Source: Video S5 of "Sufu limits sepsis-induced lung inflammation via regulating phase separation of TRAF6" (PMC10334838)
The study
The authors ask how Sufu, a Hedgehog pathway protein, relates to the signalling protein TRAF6 during the response to bacterial lipopolysaccharide (LPS), using mice, macrophages and cultured cells.

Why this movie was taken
It is the control for a photobleaching (FRAP) comparison with Sufu-transfected cells. Living GFP-TRAF6-Blue cells (HEK-293-derived, expressing human TLR4, MD-2 and CD14) were transfected with empty vector and given LPS for 30 min before imaging on a Leica SP8 microscope. Green is GFP-tagged TRAF6. Single panel; the white arrow marks the TRAF6 protein that was photobleached. Five images were taken before the bleach and 80 after it, 1.5 s apart; the printed clock runs from 0 to 126 s. Scale bar 5 µm.

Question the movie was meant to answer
In control cells, what happens to the GFP-TRAF6 signal at the marked place after it is bleached, and over what time?

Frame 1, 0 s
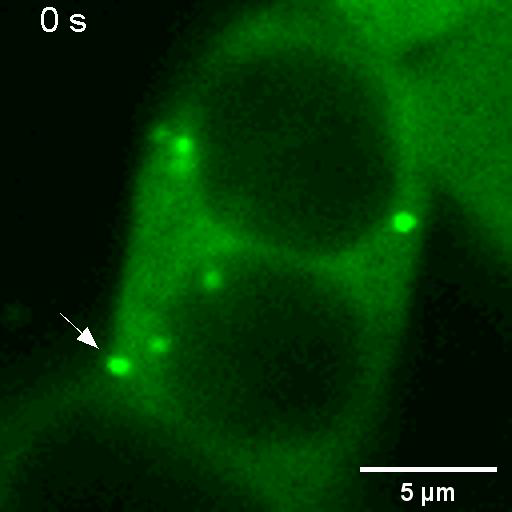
TRAF6 is a cytosolic ubiquitin ligase that relays the LPS signal. From other work, LPS bound to TLR4–MD-2, with help from CD14, recruits MyD88 and IRAK kinases. These gather TRAF6, whose TRAF domain binds partners, whose RING domain must dimerise to build K63-linked ubiquitin chains (PMC5702613), and whose RING, first zinc finger and coiled coil together drive self-association (PMC10865109). The chains form a platform for TAK1 and IKK and so for NF-κB.

After 30 min of LPS, these cells hold GFP-TRAF6 in two pools. A diffuse pool fills the cytoplasm and is much weaker in two large round compartments, most likely nuclei, of either a binucleate cell or two tightly apposed cells. A concentrated pool sits in several compact puncta of roughly a micron or less, some beside the nuclei and others near the cell edge, including the arrowed one. Their differing brightness suggests that they hold different amounts of TRAF6. They are probably signalling assemblies, but LPS alone cannot be credited: the paper's PBS-treated cells (Supplementary Video 1) also hold compact TRAF6 puncta, and co-expressed TRAF6 can be drawn into p62 bodies (PMC5340530).

The arrowed punctum is still intact, before the bleach. Destroying its fluorescence will test whether its TRAF6 trades places with unbleached cytosolic molecules: refilling would indicate a dynamic condensate-like assembly, while lasting darkness would indicate tightly held protein. The unmarked puncta serve as internal references for drift and general fading.

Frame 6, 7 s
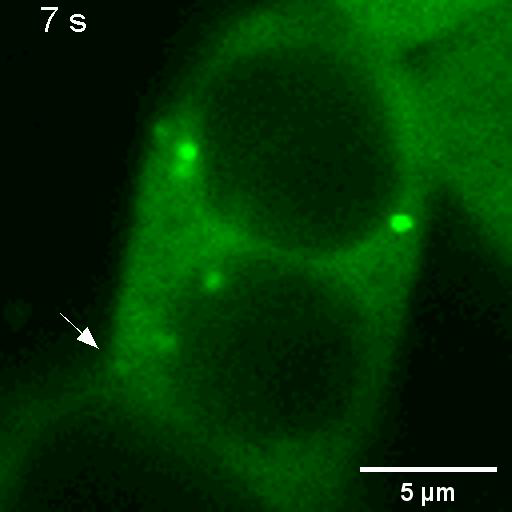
The laser has switched off the GFP on TRAF6 in the arrowed assembly, but the protein itself is presumably still there, now dark. The punctum stays bright through the five pre-bleach images, then drops within one interval, between 6 and 7 s, to a faint trace barely above the surrounding cytoplasm. The strong punctum at the opposite cell edge and those beside the upper nucleus keep their signal, so neither general fading nor a cell-wide loss of TRAF6 clusters explains the drop.

The cytoplasm around the target also loses signal, but only shallowly: roughly a fifth within about 0.8 µm and a tenth at 1 to 1.5 µm, fading to almost nothing beyond 2 µm, with no such dip around the opposite-edge punctum. Freely diffusing GFP-TRAF6 was therefore bleached too and has probably begun mixing with the rest of the cell, so the first refilling may depend on both diffusion and binding.

The fainter neighbouring punctum, between the target and the lower nucleus, was already dimming before the bleach and dims further as it shifts slightly. A focus change, bleach spillover or both could explain this. It is therefore a poor reference.

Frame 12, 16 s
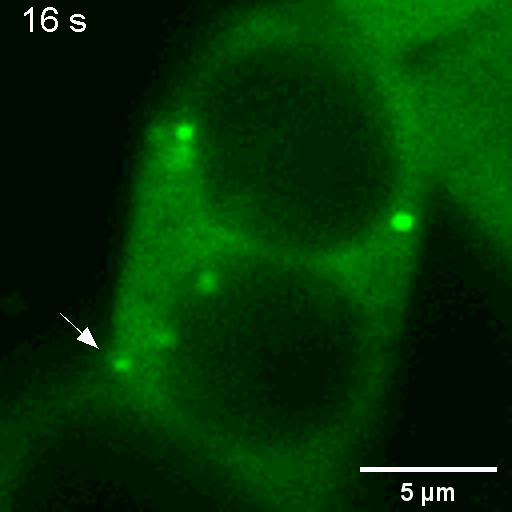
The bleached assembly is taking up fluorescent TRAF6 again, within seconds. A distinct compact spot is back by about 9 to 10 s, strengthens little until 15 s, then steps up, so that by 16 s it stands well above the surrounding cytoplasm, though still weaker than the unbleached punctum at the opposite edge. It reappears in place, with no other punctum seen moving into it, so the old scaffold most likely persisted while GFP-TRAF6 from the cytosol bound to it.

The nearby cytoplasm regains about half of its shallow loss by about 10 s, whereas the punctum is still far below its starting signal at 16 s. The slower rise therefore probably reflects mainly binding at the assembly, with diffusion contributing early. Exchange would require dark TRAF6 to leave, which cannot be seen; added growth, a small focus shift or some GFP recovering from a reversible dark state could also contribute. The opposite-edge punctum shows no matching rise, arguing against a cell-wide brightening.

The bright punctum beside the upper nucleus moves roughly 0.7 µm along with its dimmer companion, suggesting that these assemblies are not rigidly anchored.

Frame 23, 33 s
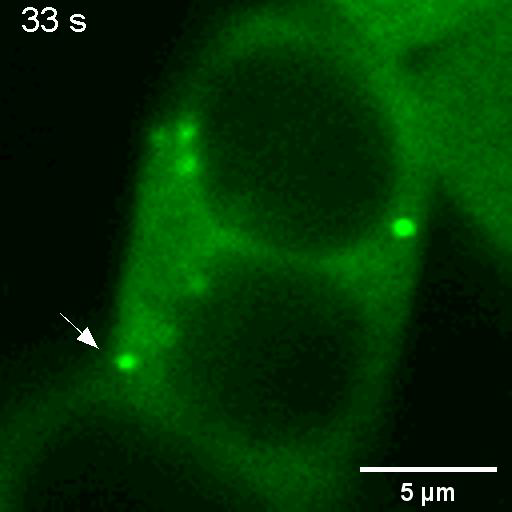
The bleached assembly gains most of its fluorescent TRAF6 in this interval, climbing steadily from 16 to about 27 s and then levelling off. The climb is at least as steep as in the first ten seconds after the bleach. By 33 s the punctum is bright and compact, with its outer part back to about four fifths of its starting signal, and it gained little between 27 and 33 s. No other punctum fuses with it, which again favours supply from the cytosol. A sizeable share of its binding sites probably turn over within tens of seconds, as expected if many weak TRAF6 contacts hold the assembly together, although net growth is not excluded.

The cores of the opposite-edge punctum and, by now, the target are clipped at the top of the display, which hides small changes there. Both puncta beside the lower nucleus fade late in the interval, and the main one beside the upper nucleus weakens at 33 s while its companion is more distinct. These mixed changes suggest movement through the focal plane rather than a shared loss of TRAF6 clustering.

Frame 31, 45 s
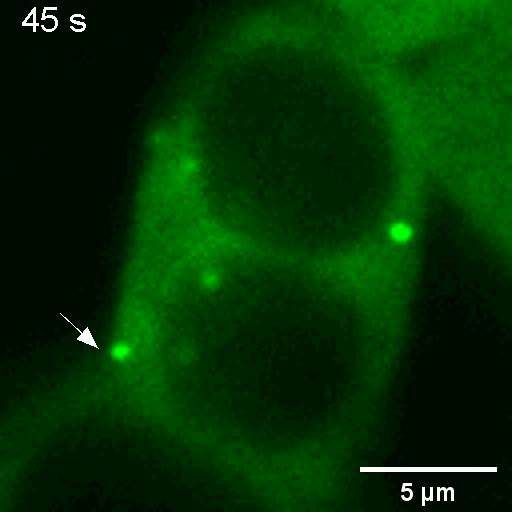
The bleached assembly has largely stopped gaining fluorescent TRAF6 and holds a bright, compact signal. Any further rise from 33 to 45 s is too small to separate from flicker, so the faster-exchanging fraction has probably been mostly replaced. Slow exchange may continue, and near-saturated display could hide it. The punctum stays somewhat smaller and dimmer than the opposite-edge one, but their starting sizes also differed, so this alone does not show an immobile TRAF6 fraction.

The target shifts about 0.4 µm along the cell edge, while its faint neighbour reappears, moves roughly 0.8 µm away toward the lower nucleus and fades. The neighbour therefore did not feed the target by fusion.

The other punctum beside that nucleus sharpens as it moves inward, whereas the group beside the upper nucleus weakens and its uppermost member is lost. These opposite changes, alongside the lower nucleus's changing outline, strengthen the case for movement through the focal plane, though local disassembly remains possible.

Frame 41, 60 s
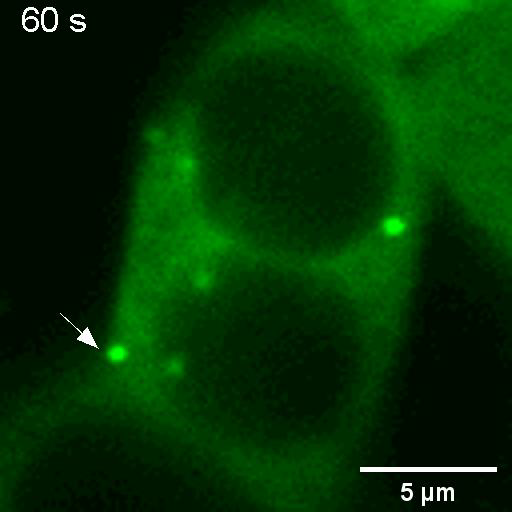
The bleached assembly keeps the TRAF6 signal it regained, staying compact and bright through 60 s with no rise clearly larger than flicker. This supports a plateau in visible recovery by roughly 25 to 38 s after the bleach. At steady state, TRAF6 molecules would probably still be binding and leaving, but with bound and free pools now similarly fluorescent, that exchange no longer shows. The target now looks close to the opposite-edge punctum, although the clipped display at both cores prevents me from giving a recovered fraction.

The faint neighbour stays barely visible until about 55 s, then sharpens by 57 s and shifts about 0.7 µm, remaining some 2 µm from the target. Its return favours movement through focus over disassembly, though re-recruitment of TRAF6 could contribute. The opposite-edge punctum moves about 0.4 µm inward along the upper nucleus, mostly after 52 s, while the target shifts only about 0.1 µm. These unequal shifts suggest local cytoplasmic motion rather than simple stage drift.

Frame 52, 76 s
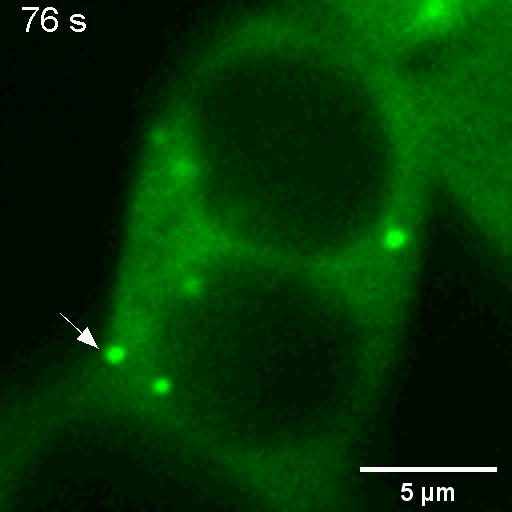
The bleached assembly holds its regained TRAF6 signal, bright and compact through 76 s and shifting only about 0.1 µm. The plateau has now lasted some 30 s, fitting balanced TRAF6 binding and release, although slow exchange hidden by display saturation remains possible.

Its once-faint neighbour brightens strongly, already by 63 s and further by about 70 s, as it moves roughly 0.8 µm along the lower nucleus, staying 2 µm from the target. This assembly clearly still holds abundant fluorescent TRAF6. Brightening during movement and long after the target recovered suggests entry into focus more than delayed refilling, though added recruitment could contribute.

The opposite-edge punctum reverses its inward shift, moving about 0.5 µm toward the lower nucleus, mostly after 66 s, so local cytoplasmic motion looks back-and-forth. In the adjoining cell, a bright, diffuse-edged TRAF6 patch appears by 73 s and strengthens by 76 s. Its abruptness suggests movement into view, but rapid clustering is not excluded.

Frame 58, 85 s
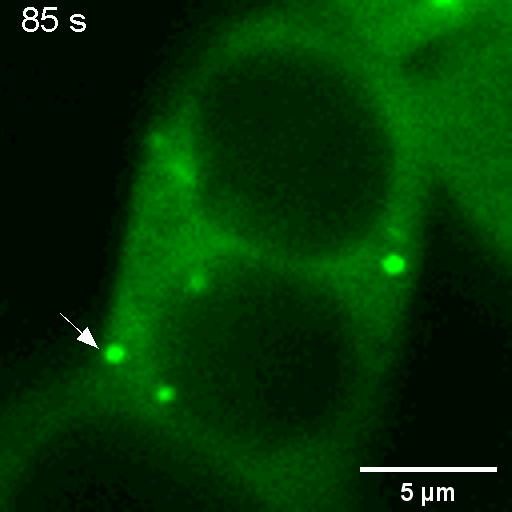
The bleached assembly keeps its recovered TRAF6 signal, compact and almost stationary, about 40 s after the recovery levelled. Its outer part has crept up, now roughly 15% brighter than at 33 to 45 s and close to its starting signal, while the opposite-edge assembly shows no such gain. A slowly exchanging TRAF6 fraction could be finishing its replacement, though slight growth or better focus would look the same.

The opposite-edge assembly is the most mobile, travelling about 1 µm further toward the lower nucleus, with most of that before 81 s, then slowing. It stays bright and compact, so its TRAF6 moves as one body. The same heading since about 66 s makes this look more sustained than the back-and-forth motion I suggested earlier; cytoplasmic flow or intermittent transport could drive it, and unequal shifts elsewhere argue against simple stage drift. A faint spot emerges about 1 µm behind it, clearest by 84 to 85 s. No splitting is visible, so this is more likely a separate small cluster entering focus or newly forming.

The main punctum beside the upper nucleus spreads into a diffuse streak by 84 s, either leaving focus or loosening. The adjoining cell's patch slides partly out of view, favouring movement as the reason it appeared.

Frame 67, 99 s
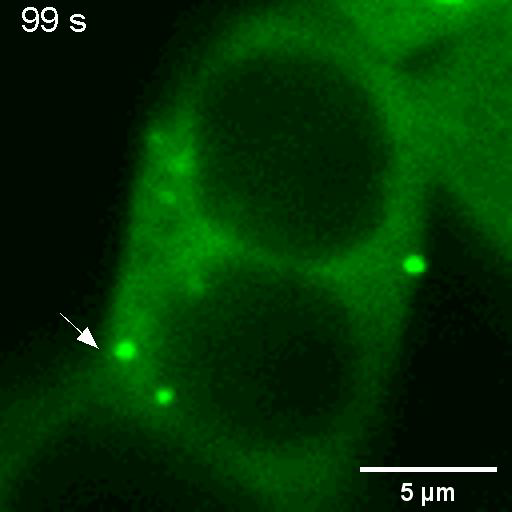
The bleached assembly keeps its recovered TRAF6 signal even as it moves, shifting about 0.4 µm inward from the cell edge, mostly after 96 s. It stays bright and compact about 2 µm from its neighbour, so the plateau of over 50 s still needs no fusion to explain it and fits balanced TRAF6 binding and release.

The opposite-edge assembly continues toward the lower nucleus until about 87 s, then turns and travels roughly 0.8 µm outward to the cell margin by 99 s. This turn weakens my reading of sustained, directed travel; shifting cytoplasmic flow or intermittent transport with changes of direction fits better. The faint spot behind it does not follow and is lost by 93 s, supporting a separate cluster.

Beside the upper nucleus, the diffuse streak gives way by 93 s to two weak spots about 1 µm apart, and the lower one moves outward by 99 s. The streak may have been overlapping clusters partly out of focus, though fission is possible. The inner punctum beside the lower nucleus fades again, probably by leaving focus.

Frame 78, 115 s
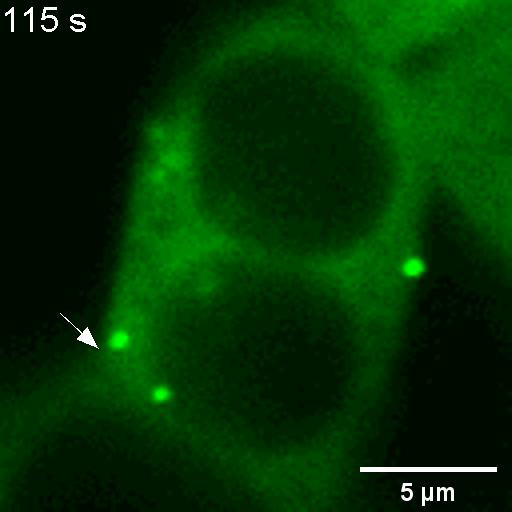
The bleached assembly keeps most of its regained TRAF6 signal to 115 s while it is displaced. It hops about 0.5 µm along the cell edge toward the upper nucleus, almost all between 105 and 108 s, then settles back slightly. It dims from 106 to 110 s, by about a quarter at its rim, and regains only part of this by 115 s. Movement partly out of focus is the simplest reading, but some TRAF6 loss cannot be excluded. Staying in one piece through the hop suggests a cohesive body.

Its neighbour barely moves, so their gap widens to about 2.5 µm without fusion. The opposite-edge assembly, so mobile earlier, now stays within about 0.1 µm at the margin, perhaps tethered or simply between moves. The hop and the dimming were therefore local.

Beside the upper nucleus, the lower weak spot moves up toward its companion, mostly after 109 s, roughly halving their gap. I see no clear merger, but their approach fits separate, mobile clusters better than the fission I left open.

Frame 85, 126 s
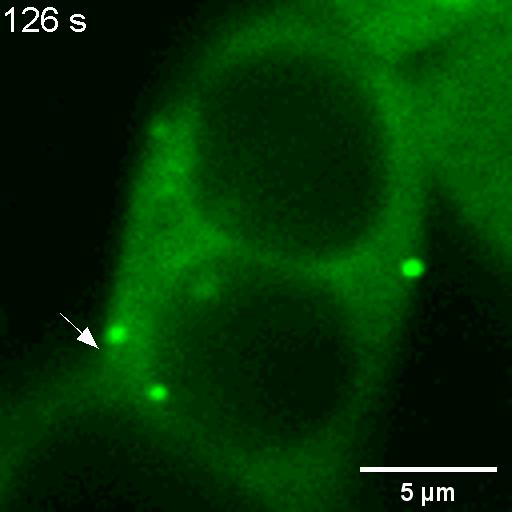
The bleached assembly ends the recording with most of its regained TRAF6 signal, still compact at the cell edge and shifting only about 0.2 µm. From about 117 s to the end it stays roughly a quarter dimmer at its rim than before its hop, while the opposite-edge assembly and the neighbour stay bright and nearly still. The loss is therefore local, from sitting partly out of focus or from some net TRAF6 release, which one optical plane cannot separate.

Beside the upper nucleus, the two weak spots draw so close that their signals run together around 122 to 123 s, then resolve again into two faint spots under 1 µm apart by 126 s. This close approach without lasting merger fits separate clusters, though contact itself is not shown.

In this control cell, most visible refilling was over by clock 33 to 45 s, about 26 to 38 s after the bleach. TRAF6 here is largely replenished from the cytosol, as in a dynamic assembly. One punctum with a clipped display gives no exact mobile fraction, and any Sufu effect needs the companion recording.

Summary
TRAF6 is a ubiquitin ligase that, in other work, gathers downstream of LPS-bound TLR4 and builds K63-linked ubiquitin chains leading to NF-κB activation. In this control cell after 30 min of LPS, GFP-TRAF6 occupies a diffuse cytoplasmic pool, with much less in the probable nuclei, and several compact puncta. These are probably signalling assemblies, although the paper's PBS-treated cells (Supplementary Video 1) hold similar puncta and TRAF6 can also enter p62 bodies (PMC5340530).

The bleach, between 6 and 7 s, leaves the arrowed punctum almost dark and the cytosol within about 1.5 µm slightly depleted, while distant puncta stay bright. A distinct spot is back by 9 to 10 s, climbs most between 15 and 27 s, levels by about 33 s and then creeps up to about 85 s. After a local hop at 105 to 108 s it ends about a quarter dimmer at its rim. It refills without fusing with another punctum, so fluorescent TRAF6 most likely came from the cytosol and bound a persisting scaffold, probably replacing dark molecules. The target and other assemblies shift separately, while some weaker puncta fade or reappear, probably by crossing the focal plane.

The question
After bleaching, GFP-TRAF6 signal at the marked place returns substantially within tens of seconds. It is bright at 0 s, nearly lost at 7 s, distinct by 9 to 10 s and bright by 27 to 33 s. Its unclipped rim gains half of its rise by about 18 to 21 s, some 11 to 14 s after the bleach, reaches about four fifths of its starting level by 33 s and approaches that level near 85 s. Most of the signal persists to 126 s.

The movie answers the qualitative question clearly but the quantitative one only partly. The clipped display, focus changes and a single moving punctum prevent a reliable mobile fraction or true half-time. Exchange is the likeliest explanation, but net growth or GFP photorecovery could contribute. In Supplementary Video 6, captioned as Sufu-transfected, the bleached assembly regains almost nothing by 126 s. That contrast fits reduced exchange with Sufu, but it is one cell each and focus loss there is not excluded.

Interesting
1. The punctum beside the target becomes brighter by 99 s than at 0 s, after moving along the lower nucleus. It may have entered focus or recruited TRAF6. The brightening is clear, its cause uncertain; fast z-stacks measuring total punctum intensity would separate these.

2. Assemblies move separately and intermittently: the opposite-edge punctum travels inward, then turns to the margin by 99 s and stays there. Transport, cytoplasmic flow or transient tethering could explain this. Unequal motion is well supported, its mechanism is a guess; imaging microtubules, actin and membranes, with acute cytoskeletal inhibitors, would test it.

3. The target exchanges TRAF6 without fusing, and two spots near the upper nucleus come close but resolve again. This need not mean a rigid scaffold: in Supplementary Video 3 two TRAF6 assemblies join and round up within about 40 s, and in stimulated 293T cells TRAF6 droplets fuse, yet recover only 20 to 60% in 5 min after bleaching (PMC10865109). Lack of contact is the simpler guess here. Three-dimensional tracking of true contacts, half-punctum bleaching and TRAF6 RING or coiled-coil mutants would test it.

